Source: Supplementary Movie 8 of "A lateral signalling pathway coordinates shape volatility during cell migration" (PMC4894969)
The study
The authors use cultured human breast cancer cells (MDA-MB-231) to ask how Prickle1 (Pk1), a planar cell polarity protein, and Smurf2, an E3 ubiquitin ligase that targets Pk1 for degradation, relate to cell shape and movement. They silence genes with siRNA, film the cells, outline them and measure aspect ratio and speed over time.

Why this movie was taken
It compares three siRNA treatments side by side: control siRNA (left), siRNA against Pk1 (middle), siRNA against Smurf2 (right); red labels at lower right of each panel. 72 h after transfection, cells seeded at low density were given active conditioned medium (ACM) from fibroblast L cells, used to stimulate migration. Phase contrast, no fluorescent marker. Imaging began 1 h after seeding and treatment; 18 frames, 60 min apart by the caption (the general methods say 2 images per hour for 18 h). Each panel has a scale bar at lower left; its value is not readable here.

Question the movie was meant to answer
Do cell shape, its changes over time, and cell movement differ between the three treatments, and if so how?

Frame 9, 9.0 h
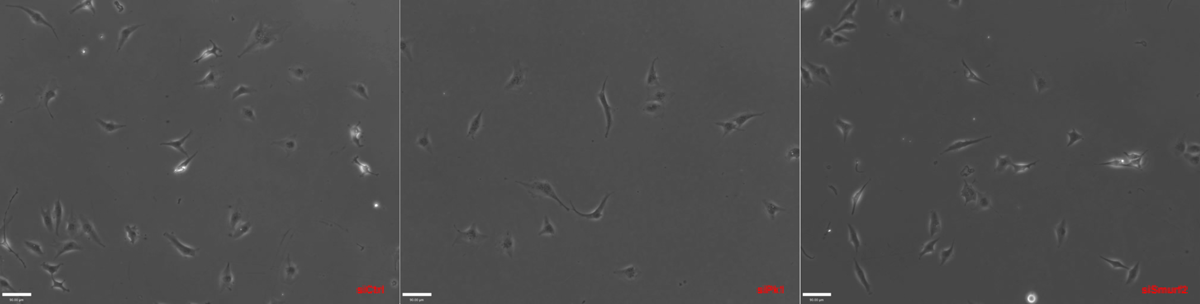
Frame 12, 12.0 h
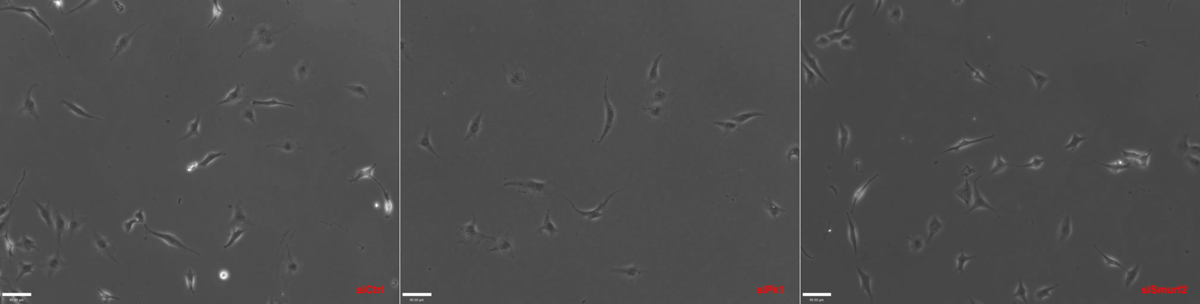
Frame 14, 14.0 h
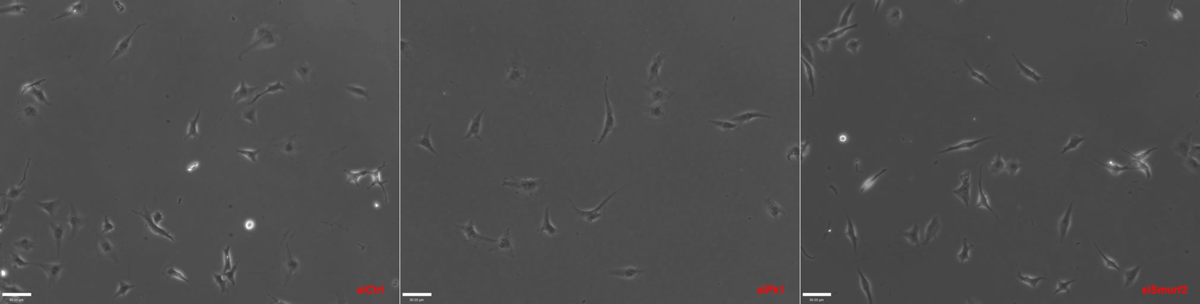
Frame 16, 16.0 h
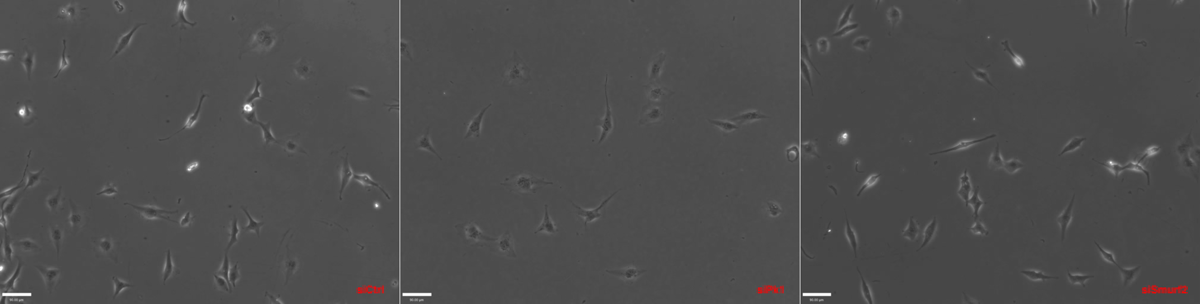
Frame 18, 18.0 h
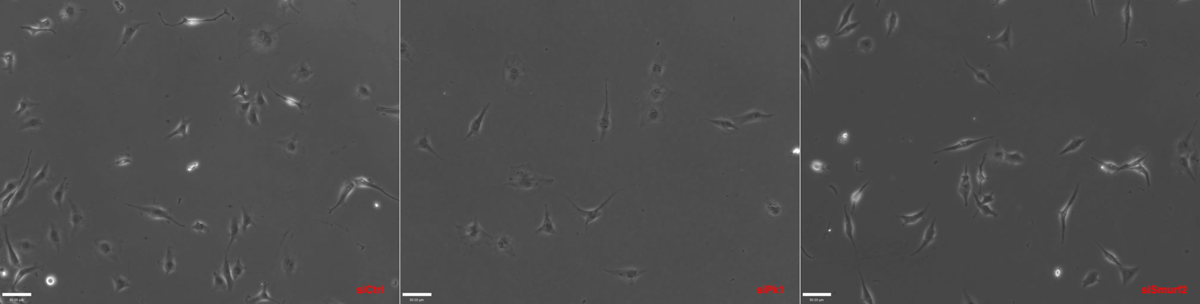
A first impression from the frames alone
A slow control cell divides, and one small thick daughter becomes a fast straight mover that often lies across its direction of travel. The parent shifts only modestly from 4 to 9 h, rounds at 11 h and gives two small bright-edged cells by 12 h. One daughter appears to travel steadily toward the top of the close-up from about 14 to 18 h, covering several of its own lengths. It points along the path at about 15 h but lies nearly across it at 16 and 18 h. The larger flat cell next to it hardly moves over the same hours. Inference: travel here needs neither a long spindle nor alignment of long axis with direction, so aspect ratio may be a poor proxy for polarity. Division may also reset motility by giving smaller, less firmly attached cells.

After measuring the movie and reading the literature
Fast daughter cell came from already-moving mother
One control breast cancer cell that had already sped up before dividing gave two fast daughters, one of which swung its long axis around as it travelled, and only one of six measured divisions in this movie gave clearly faster daughters.

What cannot be tested comes first. Frames are an hour apart with no front-rear or adhesion marker, so why this cell turns, and whether division loosened its attachment, stay open.

The event itself is real. A control cell rounds at 11 h and leaves two small bright-edged daughters at 12 h. One steps left, then climbs almost straight from 14 to 18 h. Its mean hourly step is 15.6 px, about 48 um if the bar is 90 um, against a panel median of 2.5 px; its flat neighbour barely moves. A fixed speck moves less than 1 px per step, which excludes drift. At 16, 17 and 18 h the long axis lies 71-77 degrees from the step just made.

The story built on it fails. First, the mother was slow early, but moved 7.5, 11.4 and 14.3 px in the three hours before rounding, close to her daughters' pace, and the sister was fast too. In 1 of 6 measured divisions the daughters were clearly faster than the mother. Most mothers gave only one or two usable steps, and by-eye cases (control f8, Movie 7 f8) are ambiguous, so a reset in some cells is not excluded. That a motile state is inherited is inference.

Second, 'across the direction of travel' depends on which step is used. Against the step about to be made the daughter is off by 16, 35 and 41 degrees. Among elongated moving cells the axis was within 45 degrees of the next step in 16 of 20 control, 9 of 10 siSmurf2 and 24 of 27 Movie 7 ACM tracks. In the control panel only, axes sit nearer the next than the previous step (11 of 14 tracks, p=0.005); ACM (8 of 17) and siSmurf2 (4 of 6) do not repeat this.

Third, the thick shape is partly optical: outline with halo 1.4-1.5, dark body 4-7.

The source paper already says these cells rarely show one front-rear axis and send protrusions several ways, and it uses aspect-ratio fluctuation, not level, as the correlate of speed (Figs 6, 7). The other figures viewed (1, 3, 5; Suppl. 1, 5, 6) show no division and no axis-to-velocity angle. The nearest opened work outside it is Dictyostelium shape oscillation (PMC2581918). What is left as new is one well-resolved lineage: an anecdote of ordinary multipolar migration around a division.

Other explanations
1. Division resets motility via small, weakly attached daughters (about 10%). For: daughters small and bright-edged; 1 of 6 measured divisions sped up (0.1 to about 7 px/h, one mother step), plus 2 ambiguous by-eye cases. Against: 5 of 6, and this mother was already fast. Adhesion not measured.
2. Sustained sideways, fan-like crawling (about 6%). For: 71-77 deg to the previous step at three frames. Against: 16-41 deg to the next step; along the path at f15; the axis rotates between frames instead of being held. Needs minute sampling.
3. Wrong identity between frames (about 3%): steps are about a cell length and no similar cell is nearby; f13-14 is the weakest link.
4. Drift, splice or focus (under 1%): speck steps under 1 px against 14-20 px for the cell.
5. Phase halo: distorts the mask aspect ratio (1.4 vs 4-7), not the path.

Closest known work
Nearest opened: PMC2581918 (passages). Dictyostelium shape runs in elongation, rotation and oscillation patterns; in oscillation cells re-extend perpendicular to the long axis, and shape is coordinated with movement. Same kind: axis swinging during travel. Left as new here: only one human cancer lineage, hourly, around a division.
PMC4894969 (source, opened): same cells, multipolar random migration and shape cycling. Differs: no lineages and no axis-to-velocity angle.
Abstracts only, from searches: PMC9563996 and PMC8666840 (Dictyostelium switching to fan-shaped modes; not shown here); PMC3086868 (keratocytes at low adhesion are small, round and variable; adhesion unmeasured here); PMC6122981 (CDK1 and adhesion through the cell cycle; not a lineage speed study); PMC8963884 (RPE1 nucleus-Golgi axis aligns with direction).
No mother/daughter speed study in MDA-MB-231 turned up; weak evidence of absence.

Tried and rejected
Sideways posture relative to the coming step: rejected in control, siSmurf2 and ACM. Axis leads motion: control only, 11 of 14 tracks; not repeated in ACM or siSmurf2. Speed-up after division: 1 of 6 measured; two more in Movie 8 (control f8, f15) and three in Movie 7 only seen by eye, crowded or ambiguous. Automatic links failed by mask merger for daughter 1 at f14 and the sister at f12-14; those points were placed by eye and re-centred. siPk1 and DMEM cells took almost no steps above 6 px, so angles are not testable. Aspect ratio against next step: rho 0.38 control, 0.17 siSmurf2, -0.15 ACM, so no stable relation; the control value goes against calling aspect ratio unrelated to travel.

